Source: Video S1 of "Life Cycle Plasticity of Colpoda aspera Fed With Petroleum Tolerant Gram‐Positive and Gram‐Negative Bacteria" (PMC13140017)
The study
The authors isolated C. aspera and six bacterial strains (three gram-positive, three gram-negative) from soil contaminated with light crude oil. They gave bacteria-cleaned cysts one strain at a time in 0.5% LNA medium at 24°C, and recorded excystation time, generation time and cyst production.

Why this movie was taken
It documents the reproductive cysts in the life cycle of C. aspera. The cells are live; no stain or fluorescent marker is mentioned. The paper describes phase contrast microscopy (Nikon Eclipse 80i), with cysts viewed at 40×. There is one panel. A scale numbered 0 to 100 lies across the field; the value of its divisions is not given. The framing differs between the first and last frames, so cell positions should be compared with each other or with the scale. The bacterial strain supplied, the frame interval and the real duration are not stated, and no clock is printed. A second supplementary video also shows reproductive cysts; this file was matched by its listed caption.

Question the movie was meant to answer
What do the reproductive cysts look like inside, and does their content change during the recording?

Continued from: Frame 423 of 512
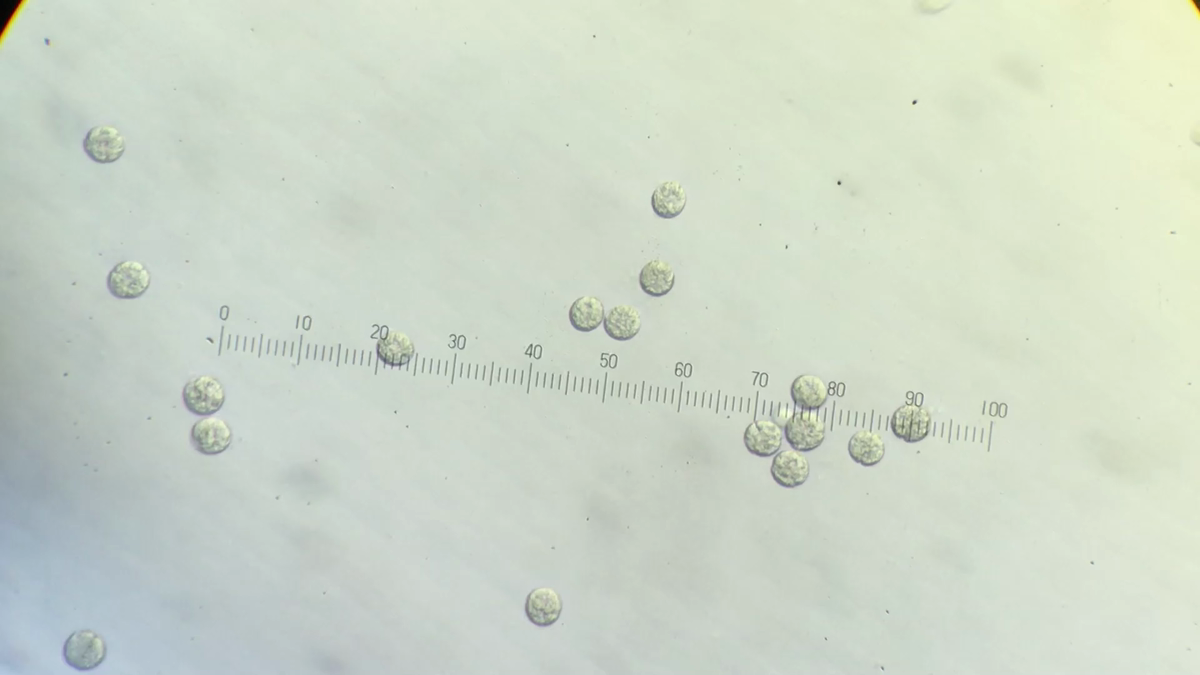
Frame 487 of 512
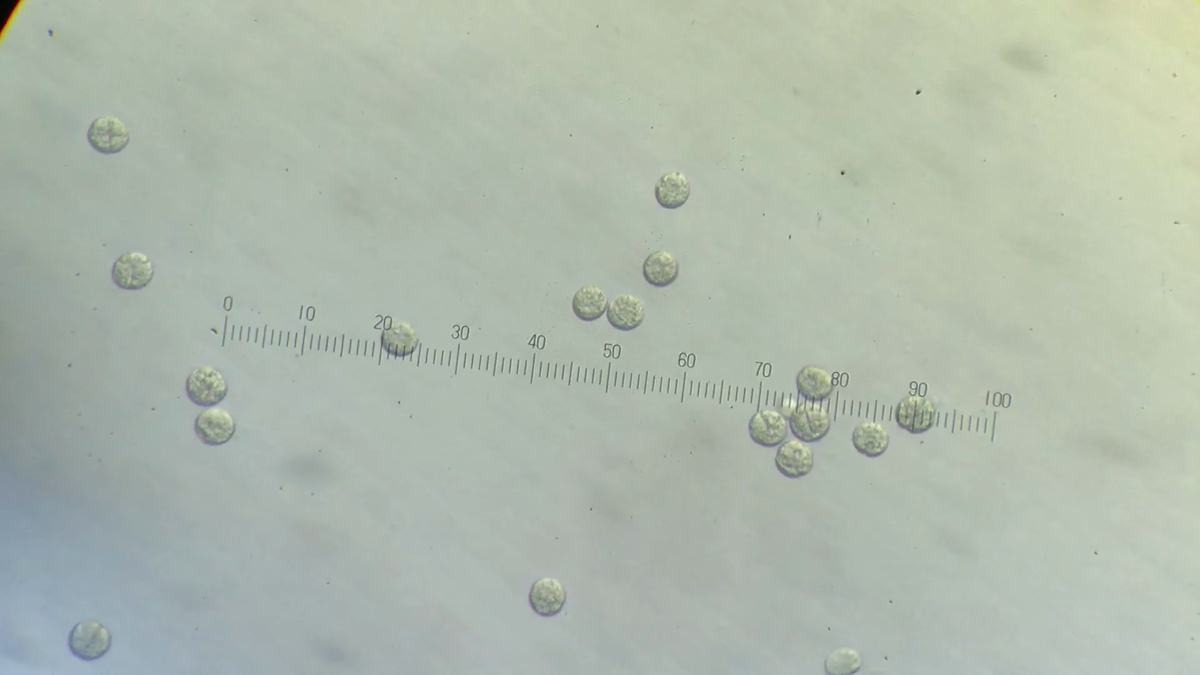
The encysted cell in the inner cyst beyond the 50–60 marks starts turning again after its pause, in its original direction, by about a third of a turn. The touching-pair member nearer the 0 end continues the opposite way by a similar amount. A resting spell followed by the same rotation fits an enclosed cell restarting its ciliary beat.

The lower cyst of the stacked pair also changes. Its lines meeting near the centre fade over the first half of the interval and give way to a curved boundary near the side away from the scale, while the cyst stays beside its partner and the lower-left and lowest cluster cysts keep their patterns. Daughters rearranging could do this, and focus or light explains it less well, but rolling in place remains possible. The outermost cyst beyond the 0 end shows crossing lines that quarter it, consistent with four daughters.

The sliver noted beyond the 100 end was probably the Colpoda swimmer that now enters there. It nearly stalls while its long axis swings toward the upper edge, then leaves that way: another reorientation in open water without contact. A smaller swimmer lingers at the lower edge, slipping partly out of view and back; it could be grazing, but feeding is not resolved. All seventeen cysts stay closed.

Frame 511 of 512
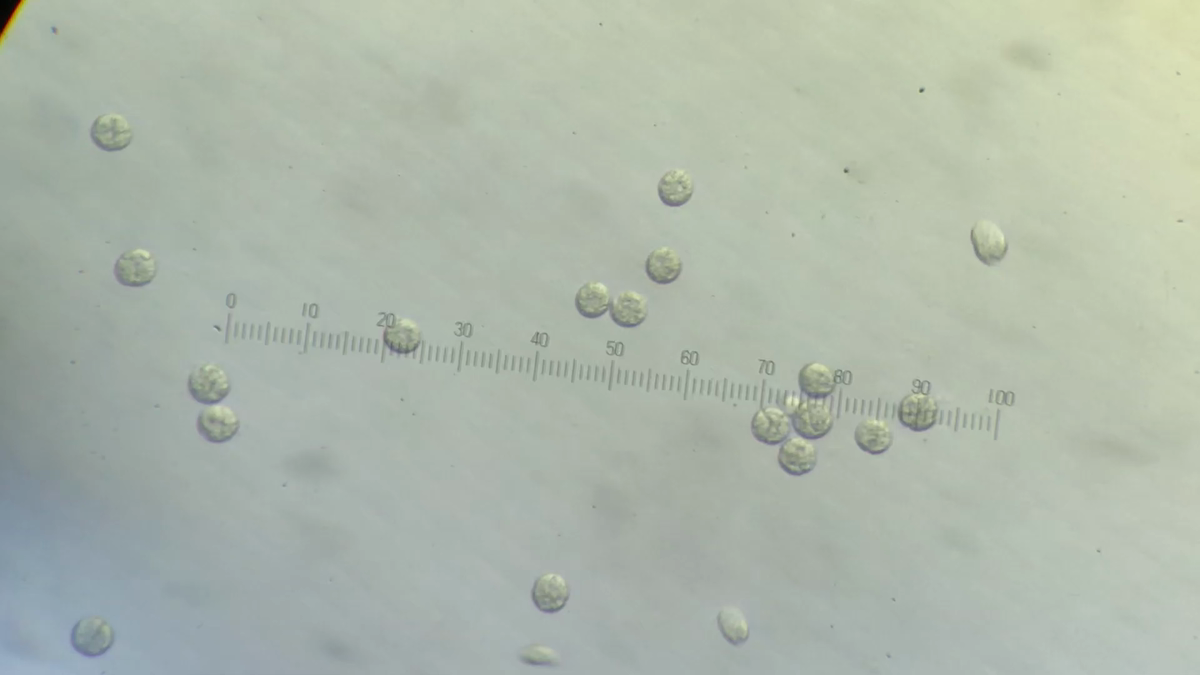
The reproductive cysts end the recording closed, some with cells still turning inside, while Colpoda swimmers keep patrolling between them. One swimmer enters through the edge beyond the 100 end, crosses about five cyst widths toward the scale's level, and then bends toward the upper edge. It slows only slightly, and its body swings from lying along its path to nearly crosswise to the scale, so this turn needs no stall. The swimmer lingering at the lower edge follows that edge, then turns inward, which fits exploring, though grazing remains possible. Another enters beneath the lone lower cyst without visibly displacing it, and a blurred one dips in at the upper edge and fades out of focus.

The inner cyst beyond the 50–60 marks turns by nearly another quarter turn, and one of the touching pair about half as far the opposite way. In the lower stacked cyst, the curved boundary gives way to lobes around darker central spots, again consistent with daughters moving, but softer final focus limits this reading.

Across the movie, the cysts are densely granular and several show probable two- or four-part partitions. The contents of at least three cysts without a visible partition rotate in place, while most partitioned cysts do not; no new division or release is shown among the seventeen.

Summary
*Colpoda aspera* alternates between swimming, bacteria-eating cells and settled cysts. In *Colpoda* generally, a fed cell rounds up and divides inside a thin wall, and its daughters later swim out. Both forms share this field. Seventeen densely granular cysts stay closed from frame 1 to frame 511, several with partitions that suggest two or four daughters. Others show no partition, and in at least three of these the contents rotate in place. The inner cyst beyond the 50–60 marks turns about three times in all, pausing around frames 360–440. One member of the touching pair turns about two and a half times the opposite way, and the outer cyst beyond the 50–60 marks turns more slowly. Most partitioned cysts hardly turn, but the stacked pair's boundaries change between frames 199 and 285 and again by frame 487.

Swimmers, presumably driven by cilia, cruise, slow and turn between the cysts (for example frames 85–95 and 407–423), and enter or leave the field. Close passes nudge several cysts (near frames 9, 164, 287, 300, 345 and 370). No new division or release is seen, so the visible cysts did not supply the swimmers. Real elapsed time is unknown.

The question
Inside, the cysts are full of granular cytoplasm, probably reserves and food vacuoles. The lower-left cyst is plainly split by one line throughout. The outermost cyst beyond the 0 end is quartered by crossing lines late on (frames 460–500), and the one between the 80 and 90 marks probably also holds four daughters (frames 41–45). Others look mottled, or have a smooth centre that could be a nucleus or a gap between daughters (frame 397), so daughter number is uncertain for most.

The contents do change position. Granules rotate in the unpartitioned cysts while touching or nearby cysts, seen in the same light and focus, stay still. Boundaries in the stacked pair also change more than in neighbouring cysts, which fits daughters rearranging, though out-of-plane rolling of the whole cyst is not excluded. Daughter number did not demonstrably increase.

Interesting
First, undivided-looking cells turn inside closed cysts, at up to about 4° per frame, in opposite directions in neighbours, with one stopping, reversing slightly and restarting (frames 340–487). They probably row themselves round with cilia before division. In *C. steinii*, reproductive cysts raise cilium-assembly and motility genes (PMC11237667). I am confident of the rotation, less so that the wall stays still and that cilia drive it. Higher magnification with cilia and wall resolved, followed until division, would test both.

Second, swimmers displace cysts by up to about half a cyst width, and two cysts roll as they are pushed (frames 298–310 and 370–374), so these cysts are weakly attached and might disperse easily in soil water. *C. steinii* reproductive cysts lower cell-adhesion genes (PMC11237667). I am confident of the displacement but not of its cause or consequence. Tracer beads would separate contact from ciliary currents, and controlled flow would compare the attachment of reproductive and resting cysts.

Third, swimmers often slow and turn in open water without contact (frames 87–95 and 407–423). In the cells that could be followed closely, the paler end leads and the dark-spotted end trails through every turn (frames 1–64, 88–163 and 199–263). This suggests steering by uneven ciliary beat rather than backing up, which may help them search for bacteria. I am confident of the turns but not of their function. High-speed imaging with and without bacteria would test both ideas.

